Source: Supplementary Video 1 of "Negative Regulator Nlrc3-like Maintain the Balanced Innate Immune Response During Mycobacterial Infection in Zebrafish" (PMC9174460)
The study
The authors infect zebrafish embryos, which have innate but not yet adaptive immunity, with Mycobacterium marinum, and test what nlrc3-like does in the innate immune response by comparing mutants with their siblings.

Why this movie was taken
To follow neutrophils live after a local infection. Embryos of the Tg(lyz:GFP) line, 3 days post fertilization, were injected subcutaneously with M. marinum carrying Tdtomato. Green marks neutrophils (lyz:GFP); red marks the bacteria; grey is the transmitted-light view of the tissue. Two panels are stacked: top, a non-mutant sibling (labelled "sibling"); bottom, an nlrc3-like mutant (labelled "nlrc3l -/-"). Z-stacks were taken every 1 min 30 s; the printed clock, in minutes post infection (minpi), runs from 27.0 to 304.5. Scale bar 50 µm.

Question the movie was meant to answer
How do neutrophils behave around the injected bacteria over the first hours, and does this differ between the sibling and the nlrc3-like mutant?

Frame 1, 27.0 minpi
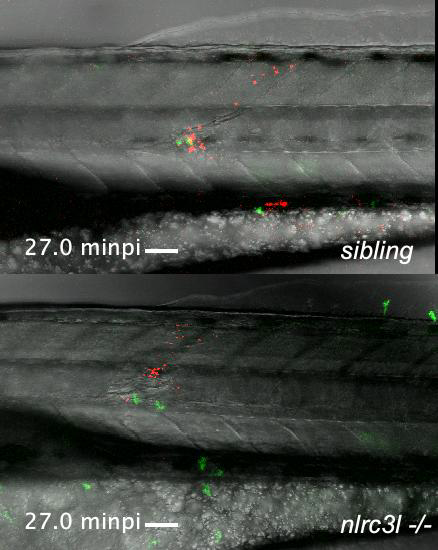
The trunk of a 3-day zebrafish larva is meeting mycobacteria with innate immunity alone: neutrophils and macrophages, with no adaptive lymphocytes yet. Only the neutrophils (lyz:GFP) and the Tdtomato-labelled *M. marinum* are labelled, so macrophages, which in other work take up much of the mycobacterial load, may be acting unseen. Neutrophils normally crawl through tissue or arrive by blood, following gradients from damaged cells and microbial products. The needle wound is itself such a signal, so early arrival cannot be credited to bacteria alone. NLRC3-family proteins are known from other systems to restrain inflammatory signalling; the experiment asks whether losing nlrc3-like changes how neutrophils find, engage and stay with the bacteria.

At 27 min the response has already begun in both fish. Bacteria lie scattered along an oblique track over the somites, densest near a disturbed patch of tissue at mid-trunk level. In the sibling, about two neutrophils already touch or overlap that cluster, and another sits beside a separate bacterial patch near the yolk. In the mutant, two neutrophils lie just ventral to the main cluster, while several more are spread over the yolk and two occupy the dorsal fin fold. The mutant therefore starts with more neutrophils in view, but one fish at one moment cannot tell us whether the genotype causes this.

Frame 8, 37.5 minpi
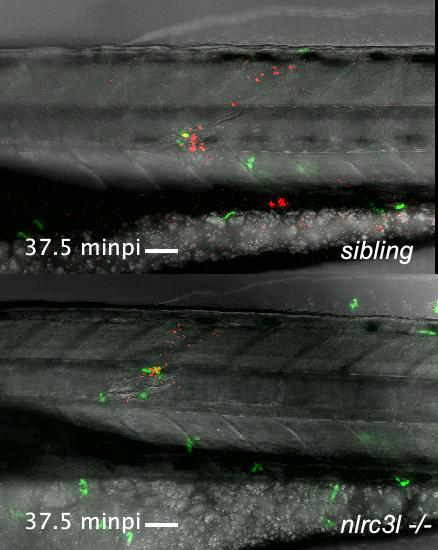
Neutrophils in both fish are now converging on the infected trunk, but contact with bacteria does not always hold them. In the mutant, cells from ventral to the main cluster crawl up to it: by 33 min two flank it, and by 36–37.5 min an elongated neutrophil overlaps the bacteria, with others at the damaged tissue below. Another climbs from the yolk border toward the somites. This fits chemotaxis, though wound and bacterial cues probably combine.

In the sibling, at least one neutrophil stays at the main cluster, shifting position within it. The cell beside the yolk-side patch instead leaves and crawls dorsally about 75 µm, roughly 7 µm/min, without visibly taking the bacteria along. That patch becomes more compact, perhaps through handling by unlabelled macrophages. New neutrophils also appear along the sibling's yolk.

Overlap in these views could mean uptake or simply cells lying above bacteria. Both fish recruit neutrophils; the mutant still shows more.

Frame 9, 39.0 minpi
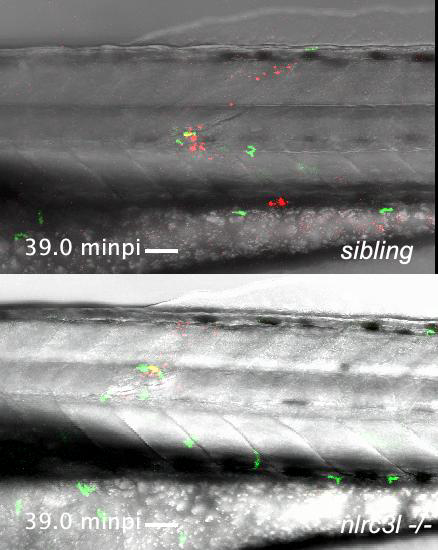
Neutrophils keep patrolling and converging in both fish, while those already on the main bacterial clusters stay there. In the sibling, the cell that left the yolk-side patch crawls about 20 µm farther dorsally in 1.5 min (roughly 13 µm/min), reaching nearly the level of the main cluster. Along the yolk border, two other neutrophils approach that abandoned patch from opposite sides, each moving about 20 µm. This suggests local guidance, but one step cannot exclude random crawling along the same tissue plane.

In the mutant, a neutrophil below the somites stretches dorsally until its tip meets the lower end of a somite boundary. Such a seam might offer an easier path than packed muscle, but one frame does not show whether the cell follows it. Another moves up from the yolk to its border, while neutrophils remain on the bacteria and at the damaged tissue.

The mutant's transmitted light brightens abruptly, so its paler bacteria are not evidence of killing, and the fin-fold neutrophils now lost from view need not have left.

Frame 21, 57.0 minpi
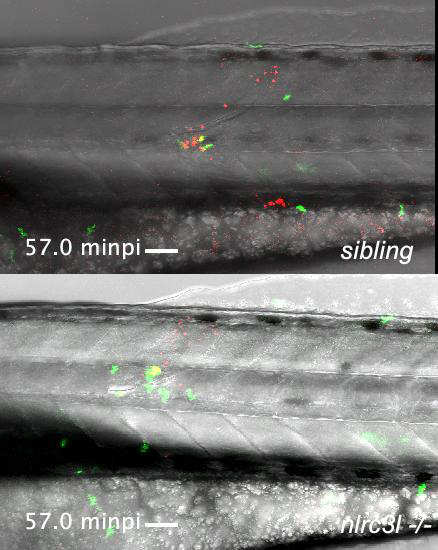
Neutrophils keep gathering at the main bacterial cluster in both fish, more of them in the mutant. In the sibling, the cell that left the yolk-side patch covers the last ~80 µm and joins the cluster by 48 min, so its crawl now looks like redirected recruitment rather than random wandering. Another neutrophil enters from the tail side around 45 min and runs about 210 µm toward the dorsal bacteria (about 18 µm/min), first along what is probably the notochord's upper edge, a likely low-resistance path.

The earlier impression of two cells converging on the yolk-side patch was only half right: one turned away over the yolk, while the other now stops just beside the bacteria.

In the mutant, two neutrophils climb from the ventral somites to the cluster, leaving roughly six cells around it and the wound. One compact neutrophil–bacteria overlap holds its place throughout, consistent with uptake or sustained contact, while neighbouring cells move around it. Starting numbers and wound size could explain the difference.

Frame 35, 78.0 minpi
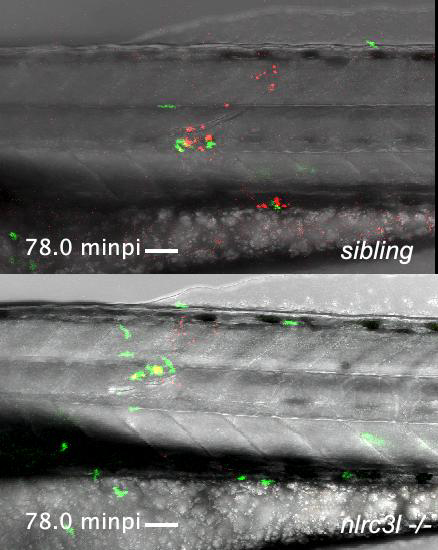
Neutrophils in both fish are arriving from several directions, while bacteria start to shift along with some of them. In the sibling, the cell beside the yolk-side patch touches it briefly, then crawls dorsally and reaches the main cluster by 75–78 min; a second recruit climbs from the head-side yolk, and a third replaces the departed cell on the patch. The dorsal runner did not stop at the dorsal bacteria: it sped along the notochord's upper edge at about 20–25 µm/min, overshot the cluster, then turned back slowly, suggesting that tissue geometry can override weak guidance.

In the mutant, neutrophils approach along the notochord edge and from the dorsal margin. Around 70 min a neutrophil stretches from the damaged tissue; by 75 min a cell with bacterial signal sits between wound and cluster, and the wound is nearly neutrophil-free. A second overlap also moves among the clustered cells. Both are consistent with phagocytic transport, though superimposed cells could mimic it; neutrophils do take up *M. marinum* after subcutaneous injection in other 3-day larvae (PMC4278808). The sibling's cluster is growing too, to three or four neutrophils, but the mutant's is growing at least as much and still holds more.

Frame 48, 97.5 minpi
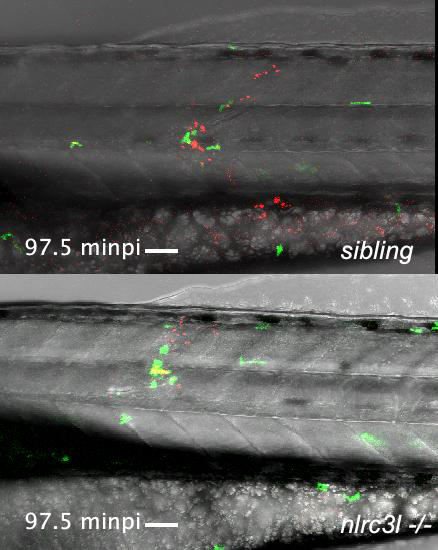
Neutrophils are now leaving infected tissue as well as arriving, more obviously in the sibling. There, the cell on the yolk-side patch crawls dorsally from about 80 min and reaches the main cluster by about 95 min, the third to pass from that patch to the cluster. The patch is left uncovered: bacteria alone do not hold neutrophils, while the cluster and its wound keep drawing them. Around 87 min another leaves the main cluster headward, covering roughly 150 µm by 97.5 min with faint, intermittent bacterial overlap, so it may be carrying bacteria away. Another climbs dorsally along the injection track. The notochord-edge runner did not simply turn back toward the cluster: it passes it and runs about 300 µm tailward at ~15 µm/min, a patrol rather than recruitment.

In the mutant, cells dorsal and ventral to the cluster draw in, and two separate bacterial overlaps merge by about 91 min, consistent with bacteria-laden cells packing together. The neutrophil that came along the notochord edge from the head side passes over the cluster and slips on tailward, while another climbs from the yolk border. Retention may differ, but both clusters turn over.

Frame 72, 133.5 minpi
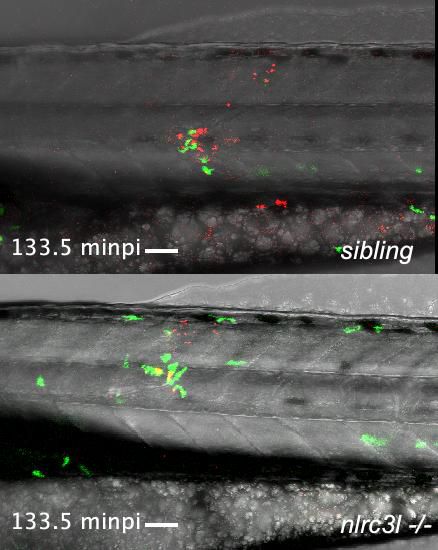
Neutrophils in the mutant are now packing around bacteria that largely stay put, while in the sibling they come and go more freely. In the mutant, the cell that was climbing from the yolk border passes below the cluster and joins it from the tail side by 115 min, at about 6–7 µm/min. By 133.5 min roughly six or seven neutrophils, several elongated, surround the bacteria, resembling a small swarm, perhaps sustained by signals from the engaged cells themselves. The two overlaps I called merged separate by 99 min and then persist side by side, as expected of distinct bacteria-laden cells.

In the sibling, the headward neutrophil reverses and nears the cluster by 127 min. Another climbs the injection track to the dorsal bacteria by 103.5 min, turns around near 107 min and is back at the cluster by about 115 min, so both were excursions.

Bacteria also travel there without lyz:GFP. One spot moves down the injection track to the cluster between about 96 and 108 min, past the climbing neutrophil. Another detaches from the yolk-side patch around 105 min and covers about 75 µm toward the cluster by 124.5 min (roughly 4 µm/min). *M. marinum* does not swim, so unlabelled macrophages are the likely carriers.

The mutant also has several neutrophils along its dorsal margin, so wider neutrophil abundance could explain its larger cluster.

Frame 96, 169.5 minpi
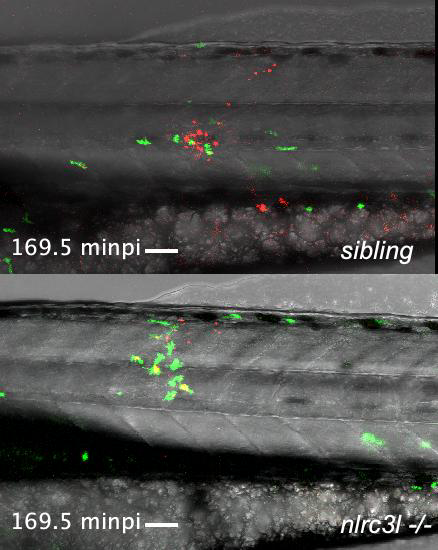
The mutant's neutrophils now form a loose dorsoventral column, roughly eight around the main cluster plus about three near the dorsal bacteria, while the sibling's send out one excursion after another and its bacteria become barer. In the mutant, my "bacteria that largely stay put" needs qualifying: one overlap shifts about 30 µm ventrally within a group of neutrophils, the other stays near the notochord edge, and by 151.5 min part of its signal separates, reaching the headward side of the cluster by 169.5 min. This looks like bacteria-laden neutrophils dispersing slowly, a looser arrangement than a tight swarm. Small overlaps also appear among the dorsal bacteria.

In the sibling, a neutrophil coming along the yolk border overlaps the yolk-side patch at about 147–148.5 min, then climbs on to the main cluster by about 159 min: again nearby bacteria do not stop it. Another leaves the cluster ventrally with overlapping bacterial signal, reaches the yolk border near 151–153 min and returns. A third shoots about 265 µm tailward along the notochord's ventral edge from 150 min at about 25 µm/min, and is running back by 169.5 min. At least one more leaves headward with faint bacterial overlap. Only about three remain, and the exposed bacteria keep rearranging, perhaps inside unlabelled macrophages. The contrast is clearer, but still comes from one fish each.

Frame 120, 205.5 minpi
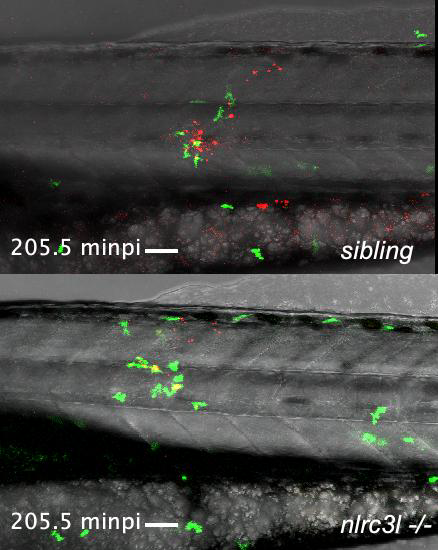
Neutrophils in both fish are now turning over around bacteria that largely stay put. The sibling's bareness did not last, partly because its wanderers came home: the tailward runner is back beside the cluster by about 173 min and a headward leaver by about 176 min. By 205.5 min about four neutrophils contact the main cluster and two more sit along the injection track beside a separate bacterial spot. Another approaches the yolk-side patch near 199 min, then backs off.

In the mutant, a neutrophil from the head side crawls about 160 µm toward the cluster in three phases: about 6 µm/min, a pause of some 10 min near 187–197 min, then roughly 12 µm/min, as if it picked up a stronger cue. Another leaves tailward, and one runs headward along the notochord edge. The dorsal part of the column thins.

One mutant overlap stretches with its neutrophil around 187 min, moves about 20 µm tailward and returns, strengthening the case for uptake. The notochord-edge overlap barely moves as surrounding cells reshape, so its bacteria may sit in an anchored neutrophil or an unlabelled macrophage. The mutant thus keeps a larger group through exchange, not simple retention, and the sibling's return narrows the contrast.

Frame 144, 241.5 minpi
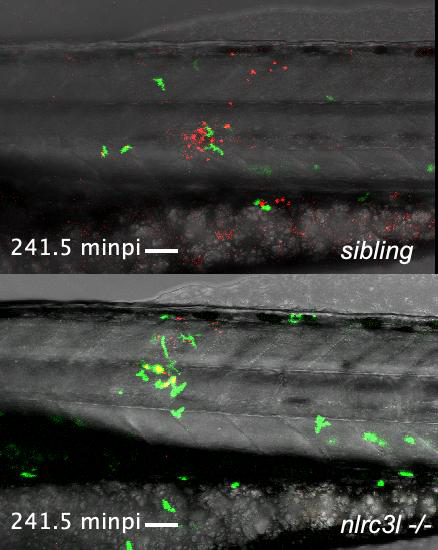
The sibling's neutrophils briefly close in on the main bacterial cluster and then disperse, while the mutant's cluster stays occupied and renews its recruits. In the sibling, the injection track empties by 211.5 min as neutrophils pack onto the cluster. From 217.5 min they spread out, and by 229.5 min it is nearly bare, though two contact it again by 241.5 min. One headward leaver carries overlapping bacterial signal about 50 µm or more before slowing, consistent with phagocytic transport.

Bacteria also move without a neutrophil: from 216 min a compact spot leaves the sibling's cluster toward the yolk border, loops back at about 10 µm/min and meets a neutrophil at 226.5 min. An unlabelled macrophage could be the carrier, and a handover there is possible but not resolved.

At the yolk-side patch a neutrophil stays in contact from about 214.5 min, so macrophages no longer have this patch to themselves.

In the mutant, about six neutrophils surround two persistent bacterial overlaps. One cell wanders about 90 µm tailward along the notochord's ventral edge and returns at about 9 µm/min. By 241.5 min, neutrophils stretch between dorsal bacteria and cluster, rebuilding the thinned column. The retention contrast widens again, although initial wound, bacterial dose and neutrophil abundance remain alternative explanations.

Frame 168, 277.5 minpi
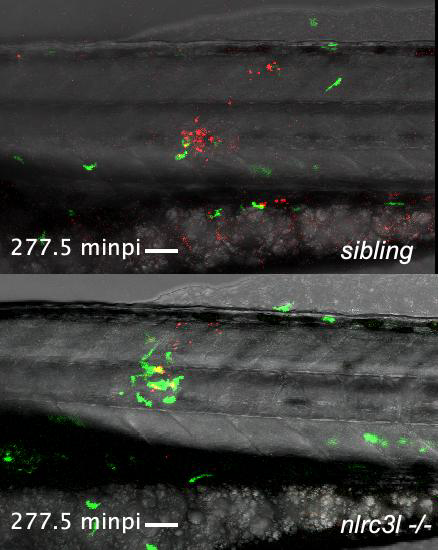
The mutant's neutrophils keep renewing a dense group around bacteria that stay put, while the sibling's bacteria end up with only one or two neutrophils. In the mutant, a neutrophil crawls headward from the ventral somites onto the notochord's ventral edge at about 8–10 µm/min, pauses from about 257 to 265 min just short of the cluster, then reaches its edge by 271.5 min after roughly 200 µm. This fits attraction from a distance. The dorsal column thins by 253.5 min, probably onto the cluster, then refills with elongated cells. Both bacterial overlaps persist.

In the sibling, neutrophils regroup on the cluster around 259.5 min, but not for long: one crawls on to the yolk border. A headward cell with overlapping bacterial signal, probably the carrier noted earlier, leaves the field near 267 min; a second headward leaver shows no such signal and turns back. The yolk-side neutrophil steps about 35 µm off its patch by 265.5 min and returns by 277.5 min, so its contact is not continuous.

The dorsal bacteria tighten into a clump partly because a bacterial spot joins them: it travels from the cluster up the injection track between about 255 and 271 min, some 115 µm at about 7 µm/min. A dim neutrophil runs close beside it for part of the way without covering it, so an unlabelled macrophage is the likelier carrier.

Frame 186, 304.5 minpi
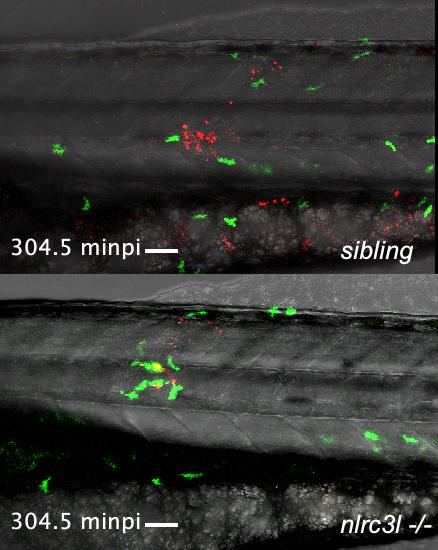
By the end of the recording, neutrophils in the sibling are still visiting but hardly holding the bacteria, whereas the mutant keeps a smaller but persistent group. In the sibling, the returning headward neutrophil meets one at the cluster's edge at 283.5 min, and a cell with overlapping bacterial signal then heads off and wanders without settling; the earlier carrier had left view, so this is probably another. A further neutrophil leaves headward, pauses about 85 µm away, then hurries back to the edge by 304.5 min; another slips off tailward. The yolk-side neutrophil leaves, so its patch ends bare. Around 292–301 min a neutrophil contacts the dorsal bacteria, whose clump has loosened. One bacterial spot travels from there about 110 µm to the cluster between 282 and 294 min (roughly 9 µm/min) without visible lyz:GFP, perhaps inside a macrophage.

In the mutant, five or six neutrophils remain, and one climbs to the dorsal bacteria, then onto the dorsal margin. The notochord-edge overlap hardly moves, suggesting stable uptake, but by 301.5 min the tail-side part of the other overlap lies bare of neutrophils.

Shortage alone does not explain the sibling's bare bacteria: well over ten neutrophils are now in its field, against about three at 27 min. Prolonged occupancy fits loss of a brake on inflammation, but one fish per genotype cannot establish this.

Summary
Neutrophils are fast innate responders that crawl toward tissue damage and microbial cues, engulf what they can and move on. Macrophages act in the same tissue but are unlabelled here. At 27 min, about two neutrophils already touched the sibling's main bacterial cluster and two lay just ventral to the mutant's. By 57 min, recruits had arrived from the yolk border, ventral somites and notochord edge, leaving roughly six around the mutant's cluster and wound. From about 75 min both groups turned over. In the sibling, neutrophils made excursions and often came back, so occupancy rose and fell: about three at 169.5 min, about four plus two on the injection track at 205.5, almost none at 229.5, and only edge contact at 304.5. In the mutant, six to eight neutrophils surrounded the bacteria between 133.5 and 169.5 min, a dense group was still there at 277.5, and five or six remained at the end, renewed by newcomers. One bacteria–neutrophil overlap at the notochord edge persisted to the end, consistent with uptake; a second was partly uncovered by then. Bacteria persisted in both fish.

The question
Neutrophils reach the bacteria within the first hour in both fish, touch or probably engulf some, and keep exchanging. The mutant's group is larger and more continuous: compare 133.5 and 304.5 min, when the sibling's bacteria are largely uncovered. The difference is weakest when the sibling's neutrophils return, around 205.5 min. The movie therefore answers the behavioural question well but the genotype question only partly. There is one fish per genotype, the mutant had more neutrophils in view from 27 min, and wound and bacterial dose are unmatched. Other work finds more neutrophils and inappropriately activated macrophages in nlrc3l mutants, with macrophages driving neutrophils to linger in the brain (PMC9110401). Abundance alone looks insufficient late on, because the sibling then has well over ten neutrophils in view and hardly any on its bacteria. Recruitment and retention remain unseparated, and the movie does not show whether bacteria are killed.

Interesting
1. Some neutrophils leave with bacterial signal. A headward sibling neutrophil carries overlapping signal out of view near 267 min, and another, probably different, cell carries some at 304.5 min, well away from the cluster. This could spread infection or deliver bacteria to other phagocytes. I am moderately sure of carriage. Photoconverting these neutrophils and examining single optical slices would test it.

2. In the sibling, compact bacterial spots travel 75–115 µm between yolk-side patch, cluster and dorsal bacteria at about 4–10 µm/min, without a lyz:GFP cell covering them (about 105–124, 216–226, 255–271 and 282–294 min). The movement is clear; carriage by unlabelled macrophages is likely but inferred. An added macrophage reporter (mpeg1), with and without macrophage depletion, would show whether they do it, and whether macrophages shape the mutant's neutrophil response.

3. Several neutrophils run fast along the notochord edges or dorsal margin; one passes the sibling's cluster, another runs about 265 µm from it and back at about 25 µm/min. Tissue boundaries may channel them and compete with chemotactic cues. The paths are clear, but the guidance is a guess. Tracking neutrophils in uninjected, mock-injected and infected fish of both genotypes would separate baseline patrol, wound and bacterial effects.

